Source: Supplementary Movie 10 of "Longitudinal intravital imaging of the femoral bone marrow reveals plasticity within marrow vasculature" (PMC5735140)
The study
The authors fix a small implant holding a gradient-index (GRIN) lens to the femur of living mice, so that two-photon microscopy can return to the same deep marrow region over weeks to months, and use it to follow cells and blood vessels.

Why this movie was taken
It follows cells marked by their location. The mouse expresses photoactivatable GFP (paGFP) in all cells; it is almost dark until illuminated at 840 nm. A 100 x 100 x 9 µm block in the centre of the field was activated, and recording began about 2 h later. Green is activated paGFP. Red is Qdots injected into the blood to label vessels; some can leak into the tissue. Left panel: red and green together; right panel: green alone. These are 3D views; the printed clock runs from 0:00 to 86:00 min. The related figure gives day 26 after surgery, a field about 300 µm wide and a 50 µm scale bar; the bar here is probably also 50 µm.

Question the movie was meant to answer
How do the cells marked in one block of marrow behave over about an hour and a half?

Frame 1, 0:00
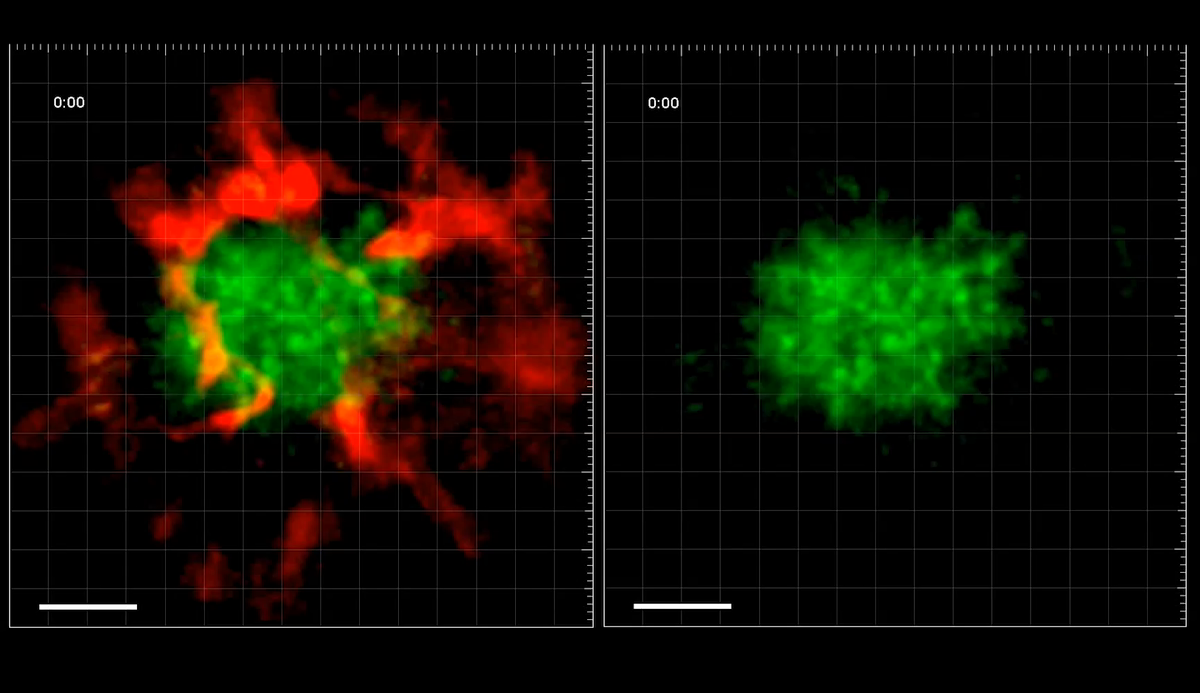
The tissue is living femoral marrow, where blood-forming cells of many lineages and stages sit packed between thin-walled vessels, mostly sinusoids in marrow generally. Stem and progenitor cells, maturing myeloid, erythroid and lymphoid cells, and stromal cells share this space. Many mature cells eventually cross the sinusoidal endothelium into the blood, while others crawl within the marrow or stay put. Because every cell carries paGFP, activation marks cells by where they were, not by type. Any later spread therefore reports movement out of the block, although it cannot say which lineage moved.

About 2 h after activation, most marked cells still form one dense cluster, whose mottled texture of cell-sized bright spots suggests closely packed cells with differing paGFP content. Qdot-filled vessels curve around the cluster and cross its edge, so many marked cells lie within a few cell diameters of a possible exit; overlap of the two signals may only be cells above or below a vessel. The cluster spans roughly 145 by 110 µm, wider than the activated block. Another of the paper's movies shows the preceding two hours of this same field, and opens with a straight-sided block already about 150 by 103 µm. The extra width therefore probably comes from activation beyond the intended edges, and migration since has mainly roughened the outline. Most faint spots lying apart from the cluster appear together within one minute, just as this movie starts, and mainly over Qdot-filled vessels. They are probably Qdot light spilling into the paGFP channel; only a few away from vessels could be cells that have already left.

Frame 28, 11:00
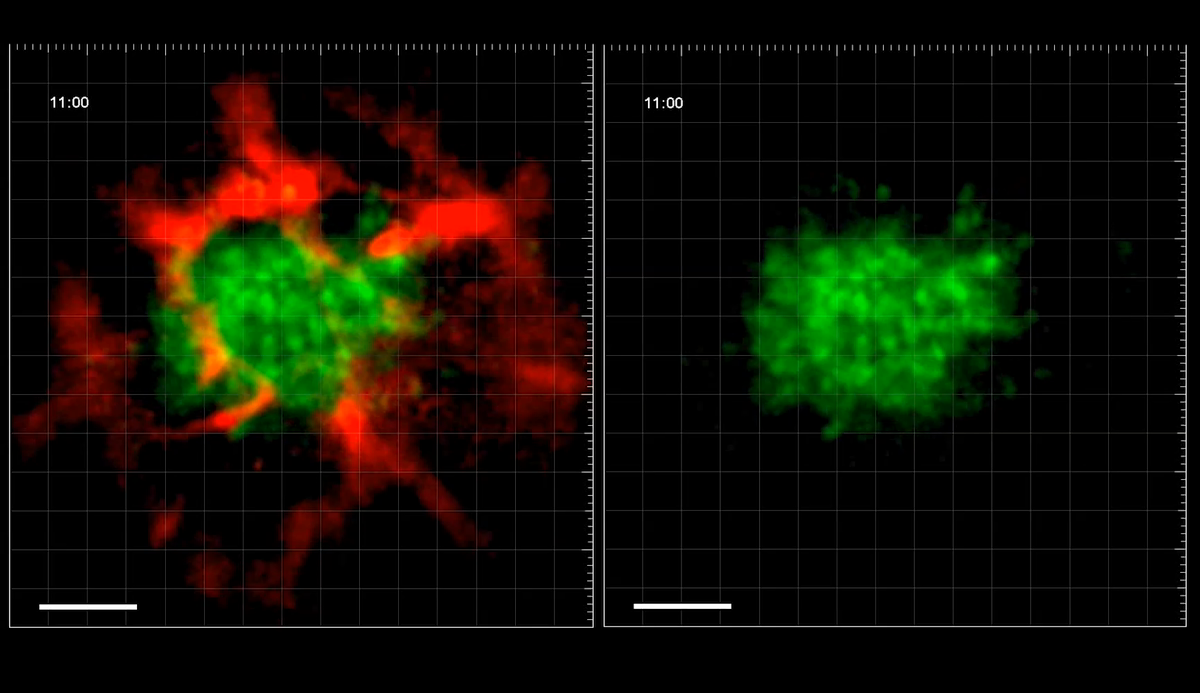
The marked population largely stays in place over these 11 minutes, while a few cells at its margin appear to shift individually. The cluster keeps its overall extent, so most cells are either resident or moving too little to leave their neighbourhood; there is no collective outflow. Near the vessel at the cluster's upper-right edge, a continuous paGFP projection breaks up from about 5 minutes into separate cell-sized spots, and a few remain just outside the margin at 11:00. This fits motile cells, perhaps maturing myeloid cells or lymphocytes, crawling between stationary neighbours. None can be seen entering a vessel.

Beside the lower-right vessel, patchy Qdot signal becomes clearer from about 5 minutes, surrounding dark, cell-sized gaps. Qdots may be leaking through permeable sinusoidal endothelium into the spaces between cells, or being taken up by phagocytes. However, a nearby vessel branch also comes into view, so a small shift in imaged depth could explain part of both changes.

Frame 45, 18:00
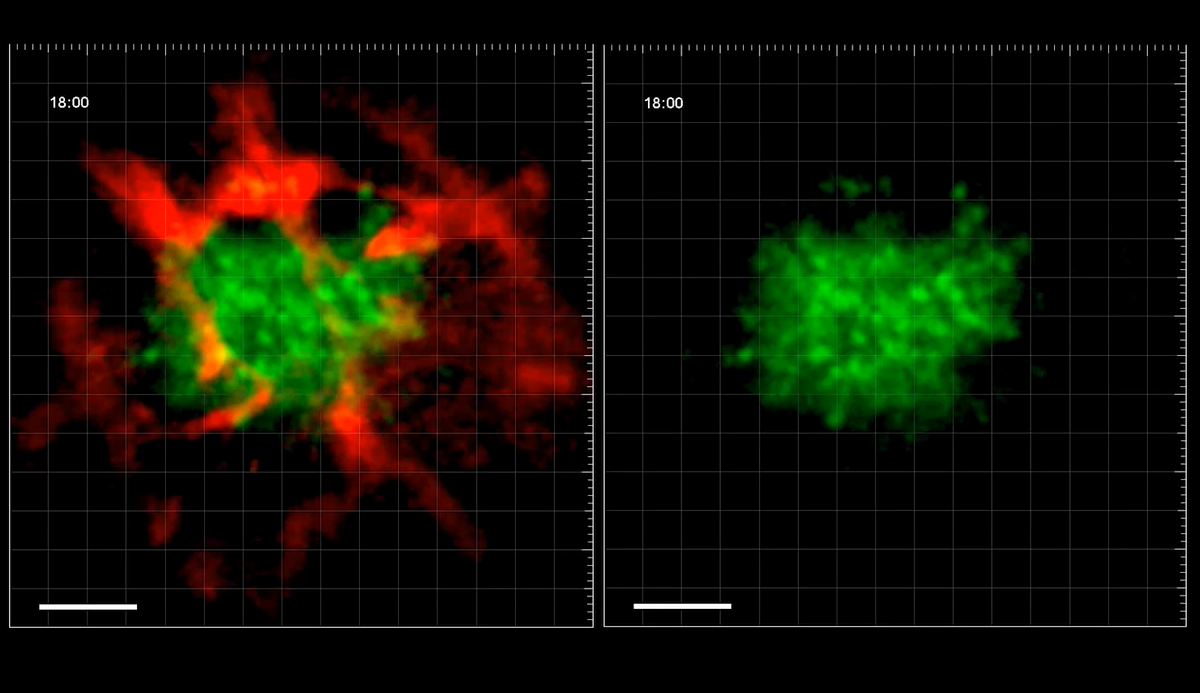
The marked cells still hold their neighbourhood, with only slight loosening at the margin. The cluster's extent and its outline against the vessels barely change over these 7 minutes, so there is no general outflow. The mottling inside shifts too much between time points to tell crawling from slight changes in imaged depth.

At the upper-right projection, the cell that separated at about 5:00 dims briefly around 10:00–12:00 and stands apart again beside the vessel from about 13:00, staying within about 2 µm of the same place. That suggests a pause after short movement, possibly through adhesion to perivascular stroma or endothelium. A cell-sized bulge at the left margin by 18:00 may be another cell starting outward, but it is too recent to call.

Small paGFP-channel spots overlie the large upper vessel. One of them was already at that place before the Qdot-like spill-over appeared in this channel, so it is probably a marked or autofluorescent cell on, in, above or below the vessel; Qdot bleed-through remains possible for the others. The upper-left vessel branch changes length within a minute or two, favouring depth shifts over vessel remodelling. The Qdot haze at right does not clearly spread, so this interval gives no evidence of worsening leakage.

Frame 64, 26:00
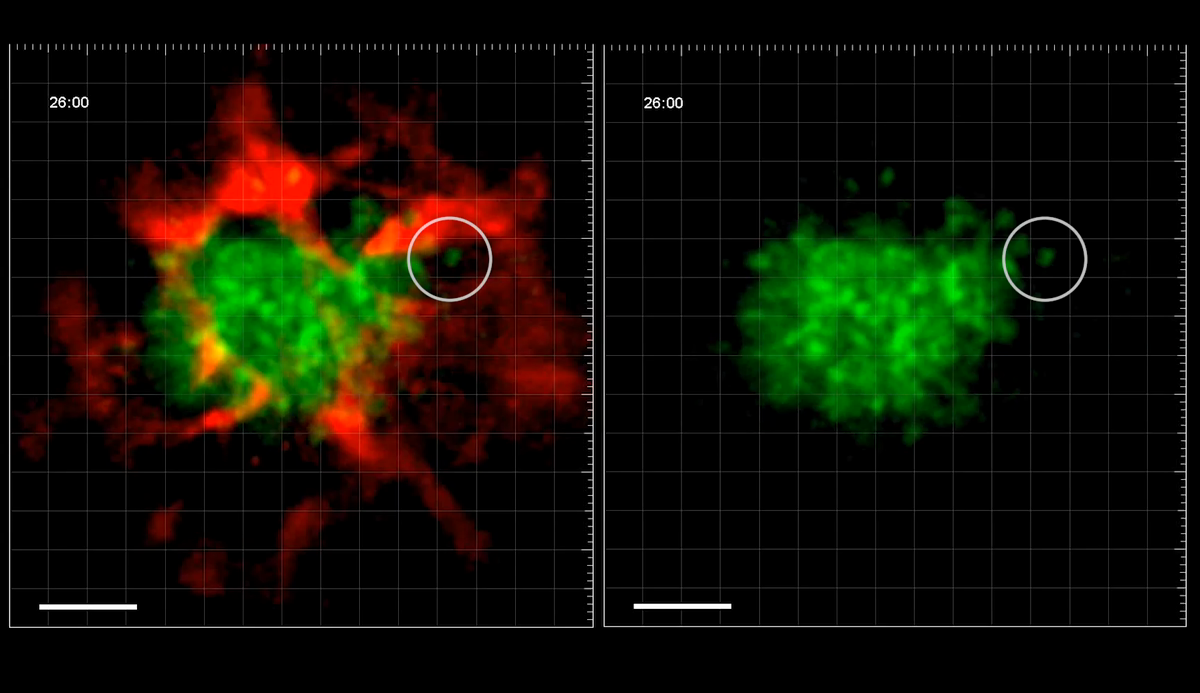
A marked cell now leaves the block on its own, while the bulk of the population stays put. A faint lobe begins to extend from the cluster's right margin at about 23:00. By 24:00 it reaches beyond the edge, joined to a marked neighbour by a thin strand; by 25:00 it is a separate cell, and at 26:00, when it is circled, it is brighter and about 15 µm from that neighbour. A cell pushing out a leading process and then pulling its body free would look like this. The upper-left vessel branch shortens at 20:00–21:00 but is steady while the cell emerges, so a change in imaged depth is a weaker explanation, although some of the brightening could come from it. The cell sits in a Qdot-poor pocket just below the right-hand vessel, so it is probably in the marrow space beside the vessel, with no sign of entry into blood.

The cell beside the upper-right projection has moved back about 6 µm toward its neighbours by 26:00. The left-margin bulge at 18:00 was gone by 19:00, so it does not support sustained outward migration.

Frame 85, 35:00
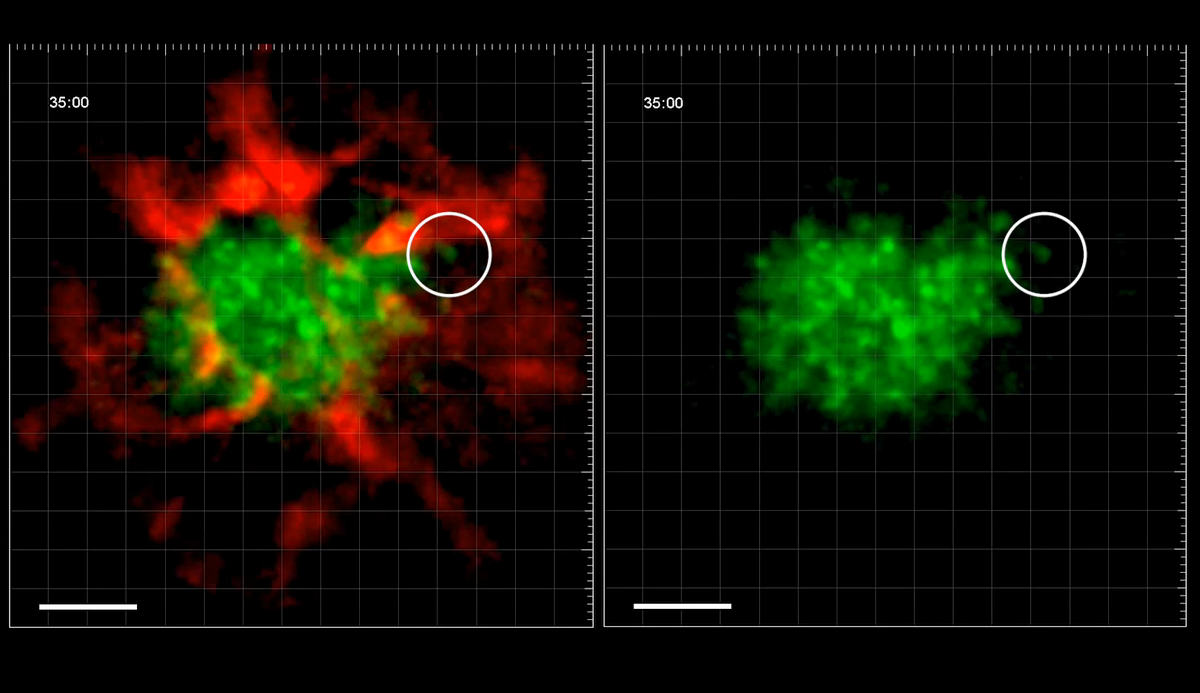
The circled marked cell now lingers next to the vessel instead of continuing outward. Over 9 minutes it stays in the same Qdot-poor pocket and ends only about 2 µm from where it began, although it shifts by up to 5 µm between successive minutes. This is probing rather than travel. Its outline alternates between compact and elongated, most clearly at 27:00 and 32:00–33:00. This could be a cell testing its surroundings while held by adhesion to perivascular stroma or endothelium, although it is small enough for depth shifts to contribute. Its persistence makes it a real cell rather than a passing speck, but there is no sign of it crossing the vessel wall, and its dimming by 35:00 may only be a change in depth.

The main population remains in place. Faint spots scatter beyond its right and lower-right margins at 32:00–33:00 and several fade, but one faint cell-sized spot below the circled cell holds its place from about 28:00 to 35:00. It is probably another marked cell resting just outside the cluster, though when it left is not seen. The Qdot haze to the right is no stronger, and if anything weaker, which argues against progressive leakage here.

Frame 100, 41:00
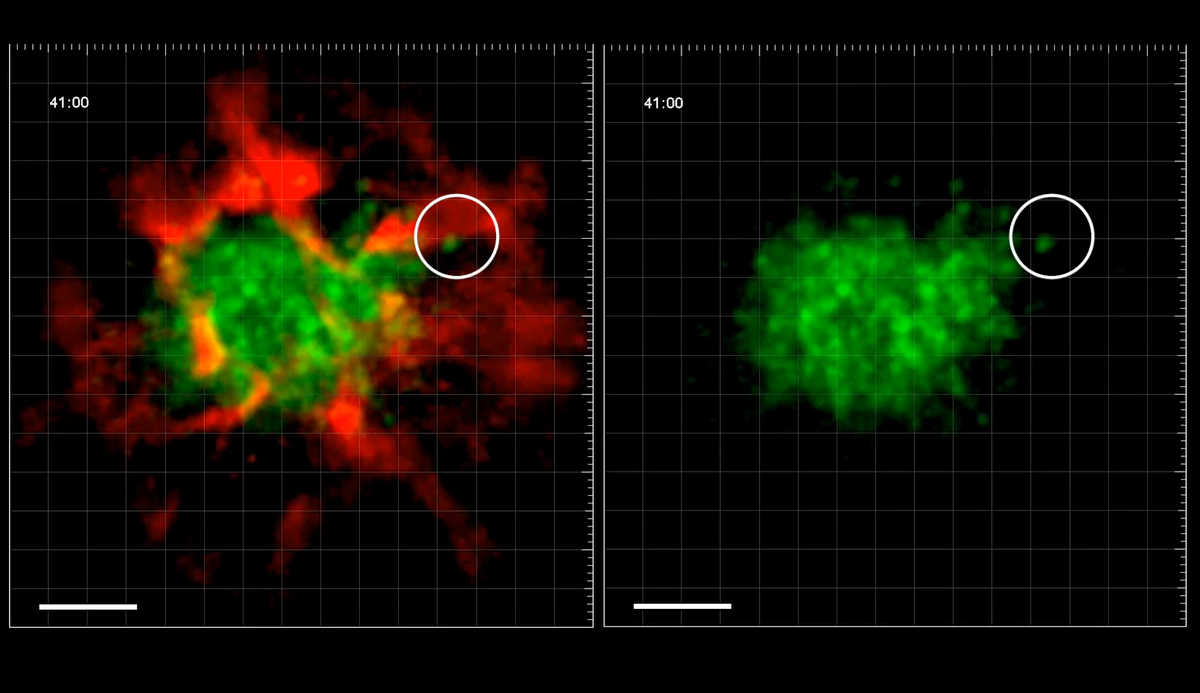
The circled marked cell creeps closer to the neighbouring vessel and now sits at its lower edge. It moves about 4 µm in 6 minutes, almost entirely toward the vessel. That net progress, about 0.6 µm per minute, is close to the average displacement rate of marrow B cells in mouse tibia [PMC11466647], so its slowness alone does not show that it is held. From about 39:00 the cell looks compact and brighter, so its dimming at 35:00 was probably a change in depth rather than loss of the cell or its paGFP. A rounded cell holding this position could be adhering to the abluminal side of the sinusoid or to perivascular stroma. Its overlap with the Qdot signal does not show that it has entered the wall, since it could lie above or below the vessel.

The bulk of the marked population again keeps its place. A faint cell-sized spot becomes separate beyond the upper-right projection late in the interval, possibly another individual departure, but the upper-left vessel branch strengthens at 38:00–40:00 and fades by 41:00, so depth shifts remain a rival explanation.

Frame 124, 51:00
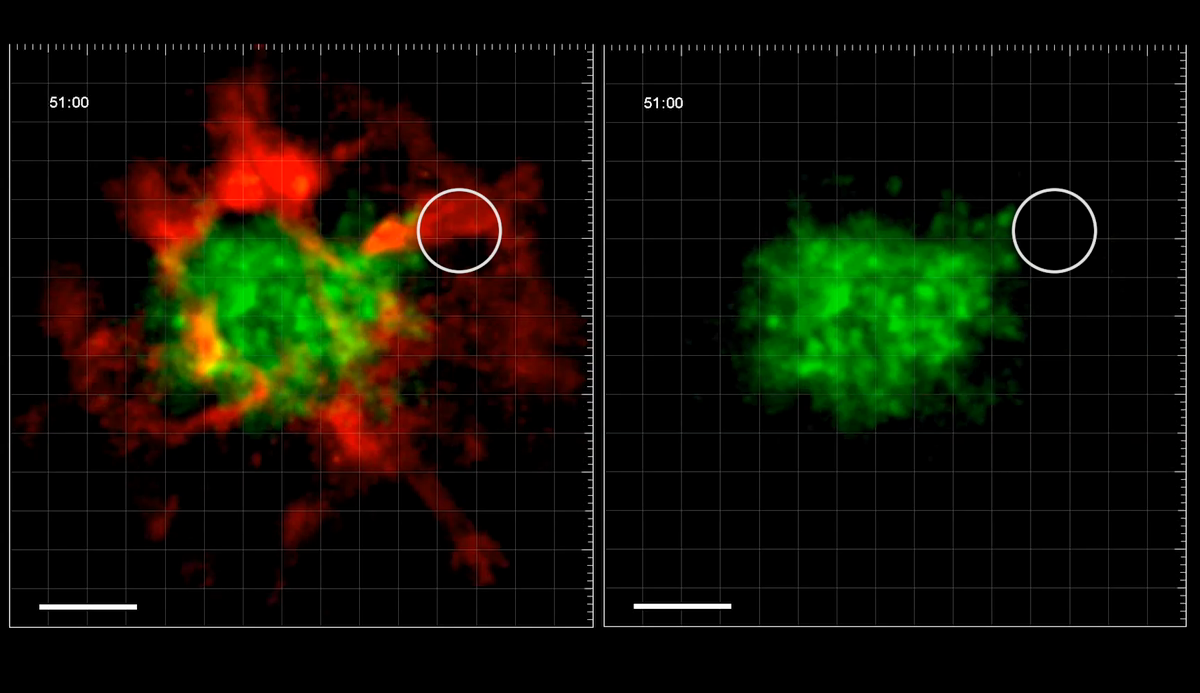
The circled marked cell may be leaving the marrow through the neighbouring vessel, the best candidate so far for entry into blood. After its slow approach, the paGFP signal moves about 12 µm between 41:00 and 42:00, from the vessel's lower edge into the Qdot-filled profile, and falls to about a third of its brightness by 43:00. The small remaining spot stays within a micrometre or two of one place from 43:00 to 48:00 and is gone by 49:00. This sequence fits a leukocyte that arrests on the sinusoid, squeezes through its endothelium, and lingers in the wall or on its inner surface before flow carries it away. A free cell in flowing blood would normally be swept off within seconds, so the pause implies attachment.

The Qdot signal at that place stays nearly level as the cell fades, making a large depth shift less likely, but the cell could simply have crawled above or below the vessel and out of the imaged volume. At one-minute sampling, the crossing itself is not resolved.

Another marked cell, at the same vessel's upper edge, doubles in brightness between 47:00 and 51:00 but does not move off. From about 48:00 the far end of the lower-right vessel begins to look wider, from leakage, altered filling or a changed imaging plane. The main marked population stays in place, so any exit is individual rather than collective.

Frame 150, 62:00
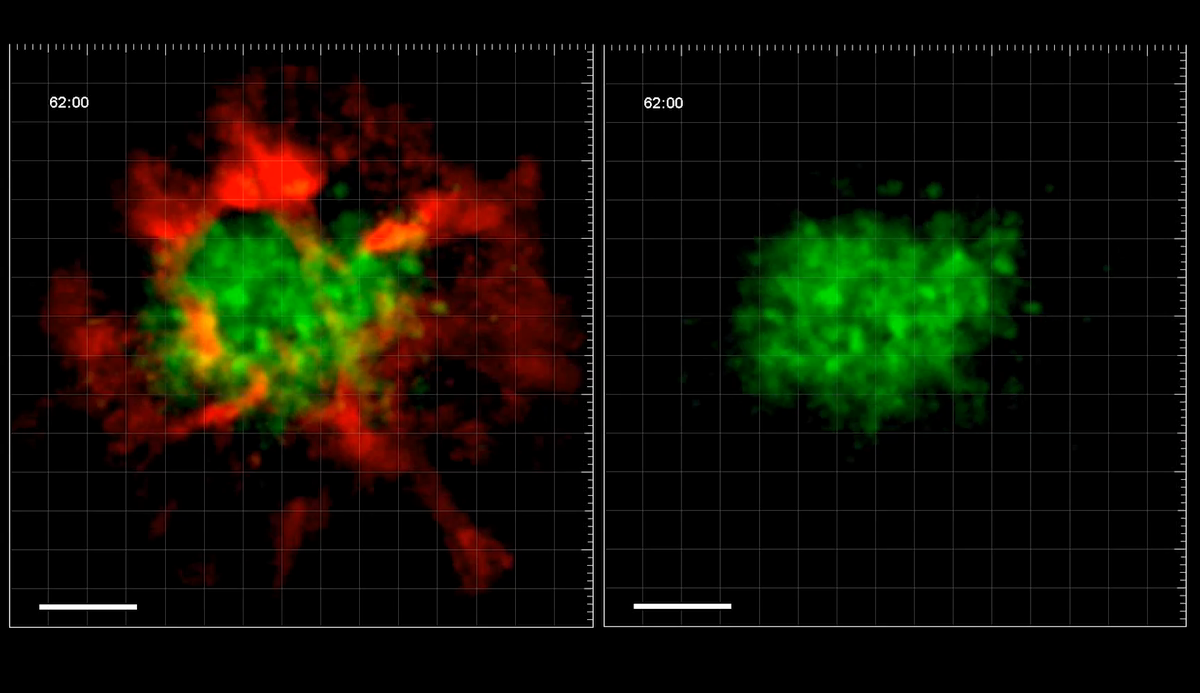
Individual marked cells keep stepping out of the block, but not all of them keep going. To the right, in the Qdot-hazy marrow below the vessel, a small paGFP-positive cell at the margin at 53:00–54:00 moves about 13 µm outward by 58:00, then turns and comes back about 11 µm toward the cluster by 62:00. The spot can be followed at every minute, so one cell is likelier than several entering the imaged depth in turn. Such an out-and-back path, a few micrometres per minute, fits a leukocyte exploring locally rather than heading straight for an exit; marrow B cells crawl at a similar mean 3.6–3.8 µm per minute [PMC11466647].

Another cell stands at the tip of the upper-right projection, in the Qdot-poor pocket. It hardly moves from 53:00 to 59:00, then elongates and shifts about 9 µm toward the upper vessel by 62:00, without visibly entering it. A spot overlying that vessel barely moves, as expected of an adherent cell, though Qdot bleed-through is possible.

The previously circled cell does not reappear, consistent with exit into blood but equally with movement out of the imaged volume. The far end of the lower-right vessel keeps widening gradually while a right-hand vessel is dimmer than earlier, so a slow change of imaged depth or tilt is as likely as leakage. The main population still holds its place.

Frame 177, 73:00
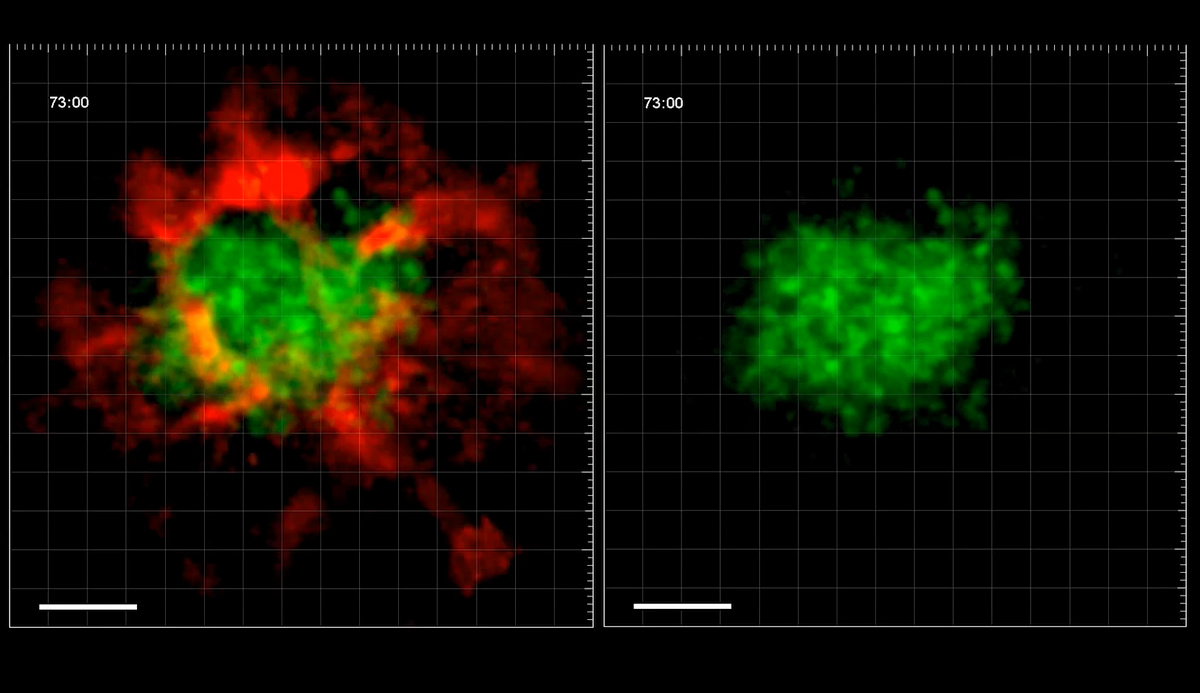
The marked cells continue to behave mainly as residents, and the few explorers at the margin pause rather than travel on. The cell in the Qdot-poor pocket stops moving toward the upper vessel and stays within a few micrometres of one spot for 11 minutes. That suggests adhesion to perivascular stroma or a pause between runs. By 73:00 a second paGFP-positive spot lies just behind it, toward the projection: perhaps a neighbour taking the same path, or the first cell stretching back.

The cell that had reversed is back at the margin by 63:00 and no longer separate by 65:00, so it probably rejoined its neighbours. One of the spots over the upper vessel fades after about 67:00 while the Qdot signal there stays strong, which weakens bleed-through as its explanation, although departure is not shown.

Inside the cluster, a bright rounded cell about 10 µm wide holds its place through 71:00. It is indistinct by 73:00, when nearby vessel profiles also change, so a depth shift is likelier than movement.

Qdot signal changes more than the cells do. The far end of the lower-right vessel widens further and then levels off at about 70:00, and patchy Qdot signal around the cluster's lower margin is about one and a half times as strong as at 41:00. Gradual leakage, uptake by phagocytes or a slow shift of the imaged plane could each do this.

